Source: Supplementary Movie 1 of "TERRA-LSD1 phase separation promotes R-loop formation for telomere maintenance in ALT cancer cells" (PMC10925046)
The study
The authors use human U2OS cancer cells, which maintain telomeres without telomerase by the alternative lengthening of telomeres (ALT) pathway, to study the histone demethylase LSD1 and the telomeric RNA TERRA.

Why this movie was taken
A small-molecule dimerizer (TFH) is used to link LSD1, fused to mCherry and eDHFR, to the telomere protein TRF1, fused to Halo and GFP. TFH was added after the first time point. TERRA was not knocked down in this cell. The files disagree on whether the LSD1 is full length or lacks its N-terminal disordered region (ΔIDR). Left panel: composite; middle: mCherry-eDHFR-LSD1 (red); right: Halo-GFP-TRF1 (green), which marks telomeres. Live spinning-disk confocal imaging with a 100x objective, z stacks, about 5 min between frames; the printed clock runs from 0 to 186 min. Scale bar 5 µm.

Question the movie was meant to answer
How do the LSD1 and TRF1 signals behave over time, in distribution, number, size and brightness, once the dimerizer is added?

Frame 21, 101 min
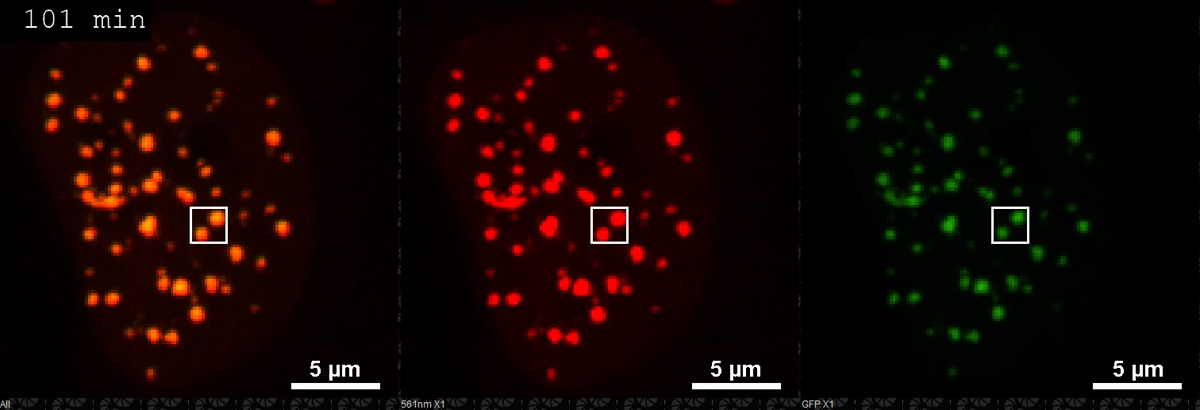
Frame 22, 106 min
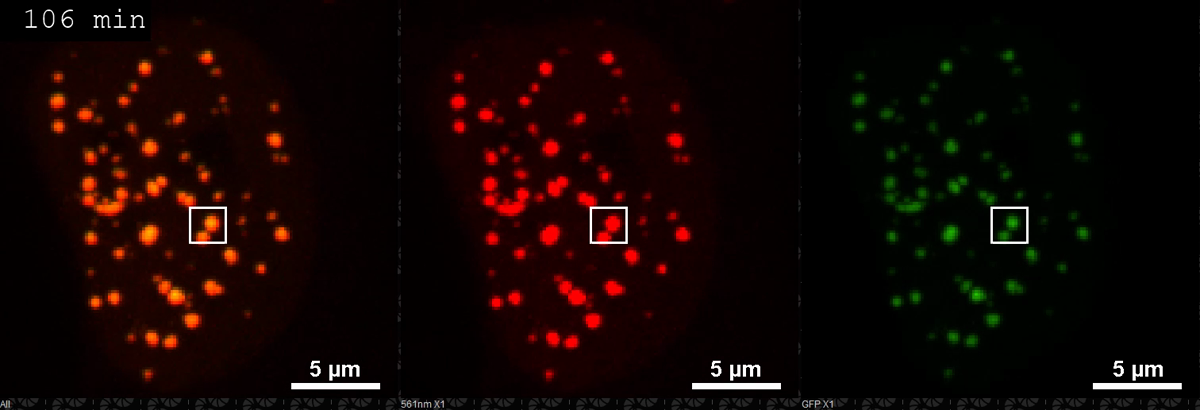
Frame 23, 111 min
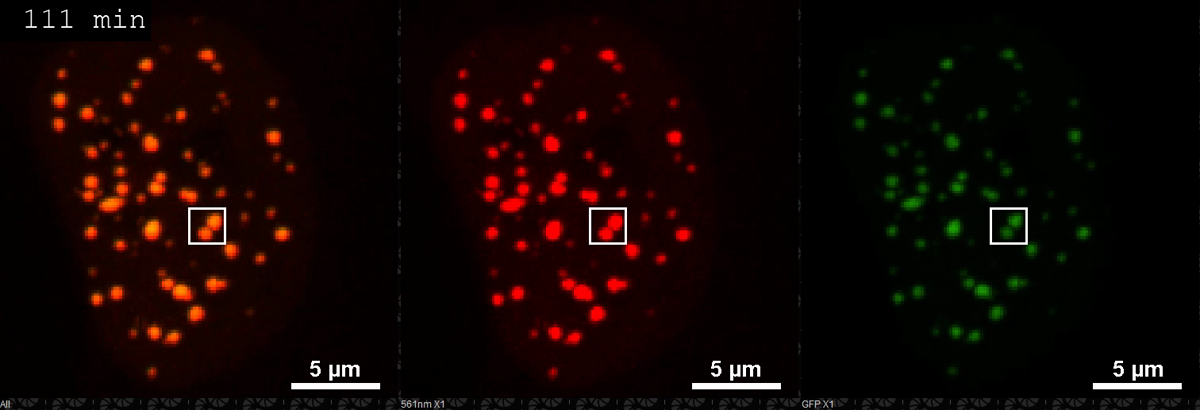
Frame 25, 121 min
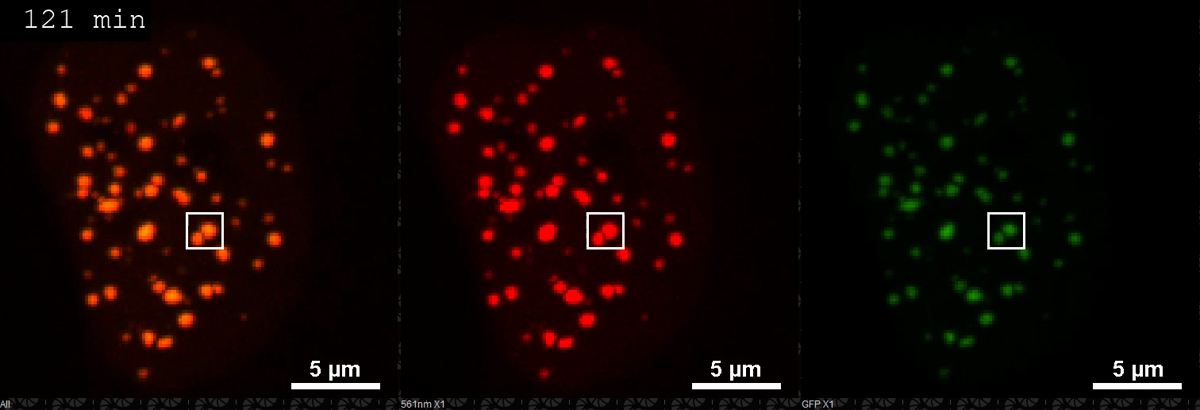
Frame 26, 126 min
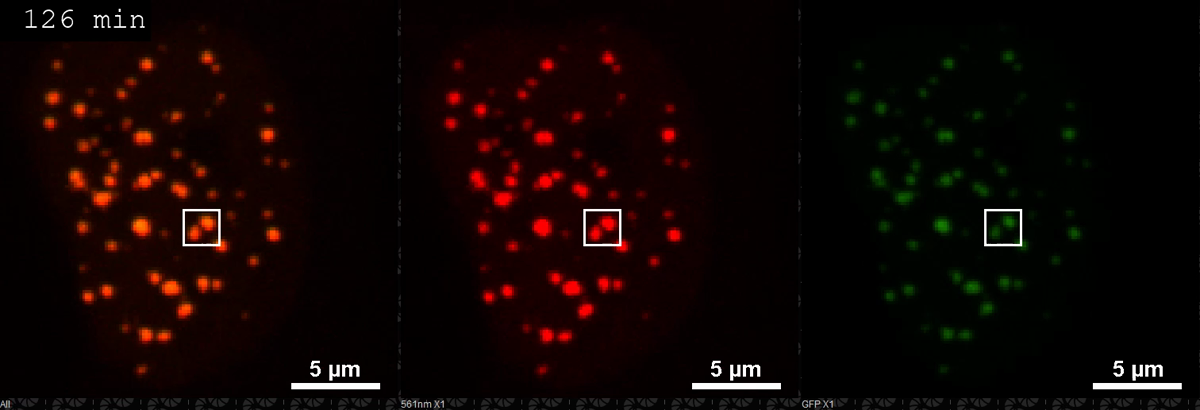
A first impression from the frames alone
Touching and coalescing are separate steps: a stall of about 45-50 min, then rounding in about 10 min. Frames: the LSD1 coats touch at 106-111 min, partly peel at 126 min, re-attach, and remain two-lobed with two TRF1 peaks about 0.7-1.0 µm apart until 151 min. They become one tapered body at 156 min and nearly round at 166 min, with TRF1 in one peak. A simple viscous drop should relax steadily after contact. Inference: adhesion of the coats and packing of telomeric DNA have different limits, with chromatin tension or a solid-like interface setting the delay and the coat relaxing quickly once that yields.

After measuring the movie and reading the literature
Neighbouring telomere bodies hover, then merge quickly
In one pair of LSD1-coated telomere spots, the two sat about 0.8 µm apart for some 45 minutes and then merged within 5-10 minutes, but the images cannot show that they were touching during the wait: the apparent neck is no brighter than blur from two separate spots would give.

What cannot be tested comes first. Whether these two bodies touched before they merged needs depth, and the movie appears to be a maximum projection of 0.5 µm slices every 5 min. The claim also rests on one pair in one cell; no other movie was scored for it.

The outline is real. In the TRF1 channel the bodies lie 1.1-1.26 µm apart until 101 min, 0.76-0.98 µm apart from 106 to 151 min, 0.52 µm at 156 min, and form one body by 161 min. A 45-min plateau ends in one or two frames.

The 'touch' is not confirmed. Fitted without the gap, two separate blurred spots predict the gap brightness: the excess is -0.20 to +0.06 of the dimmer peak in TRF1 and -0.25 to +0.11 in LSD1, similar to seven pairs of ordinary neighbours. A synthetic full-density bridge at 0.8-0.9 µm gave +0.10 to +0.38, and the merging frame +0.23 in TRF1. Against my reading, the test cannot see point contact or a very thin bridge, has little power near 0.7 µm, runs slightly negative, is weakly positive at 151 min in both channels, and failed as a control in the saturated LSD1 channel.

The 'peel' at 126 min is a 0.2 µm change, within the jitter of other neighbours. Sixteen tracked pairs spent at least ten frames within 1 µm in projection, and 7 of 16 were still separate at the end; the fate of the other nine was not checked. Dwelling at this distance is therefore common in this cell. Three other boxed events, seen only by eye, are boxed for about 10-25 min. Rounding is not steady: aspect ratio 1.03 at frame 35, 1.39 at frame 37. A dimming from 126 to 151 min ends at the merging frame; it weakens timing by eye but not the two lobes at 106-121 min.

I judge tethered neighbours that made fusion-competent contact only near 151-156 min most likely (about 60%). Tethering, contact and cause are inferred, not seen. The reader's two-step limit is unsupported, not excluded.

The paper treats fusion as a sign of phase separation. Its Fig. 4a montage seems, by eye, to be frames 30-33 of this event, without the long wait. Supplementary Fig. 5 images were not viewed. The nearest work, PMC8988007, shows tethered telomeres that coalesce once brought together; PMC8613291 already models a chromatin barrier to merging. What remains is one descriptive case of a known kind.

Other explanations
(1) The reader's: coats adhere at 106-111 min and fusion is held back by chromatin tension or a solid-like interface. About 18%. For: sustained proximity after a drop from 1.26 to 0.90 µm, then fast merging; point contact not excluded. Against: no bridge signal, jitter like unfused neighbours, one event; the 3 other boxed events, by eye, are shorter. (2) Separation in depth until about 151 min. About 15%, overlapping with the best reading. For: projection of 0.5 µm steps. Against: the lateral spacing of 0.8 µm alone is enough to keep them apart; no depth data. (3) Focus or exposure change at frames 26-31 makes the stall and sudden merger. About 7% as the whole story. For: brightness recovers exactly at frame 32. Against: two lobes at normal brightness in frames 22-25, spot width little changed (0.19-0.22 µm), merged to frame 38.

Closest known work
Nearest: PMC8988007 (opened, passages): telomeres are tethered and subdiffusive, rarely meet (one possible coalescence in 60 cells over 1 h), coalesce when brought into contact by optogenetic droplets in 11 of 24 attempts, and sometimes detach and relax back. Same: contact limits fusion. Left as new: only a single descriptive case with LSD1 coats in an ALT nucleus, a 45-min dwell near 0.8 µm before merging. PMC8613291 (opened): simulated nucleoli in a chromatin network have a metastable two-droplet state, a barrier of about 7 kT and a dumbbell transition state; this already contains the reader's chromatin-barrier idea, for nucleoli. PMC6879204 (opened): human nucleoli show neck growth for minutes after touch, hours to round up, correlated motion before fusion; no stall after contact. PMC8514506 and PMC11788481 (abstracts only): viscoelastic control of fusion speed; sticker-driven arrest.

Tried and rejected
Neck depth from raw red profiles: red is clipped. Close-pair counts in other movies: first run gave no output, rerun not trusted, above all in HeLa (245 'foci'). First neck test crashed, rerun. Two-spot fit at frame 33 failed: single body beside the drawn box. Focus change as sole cause: rejected, see rivals. Not run: 3D test of contact, exchange in the neck, measured kinetics of the other boxed fusions.

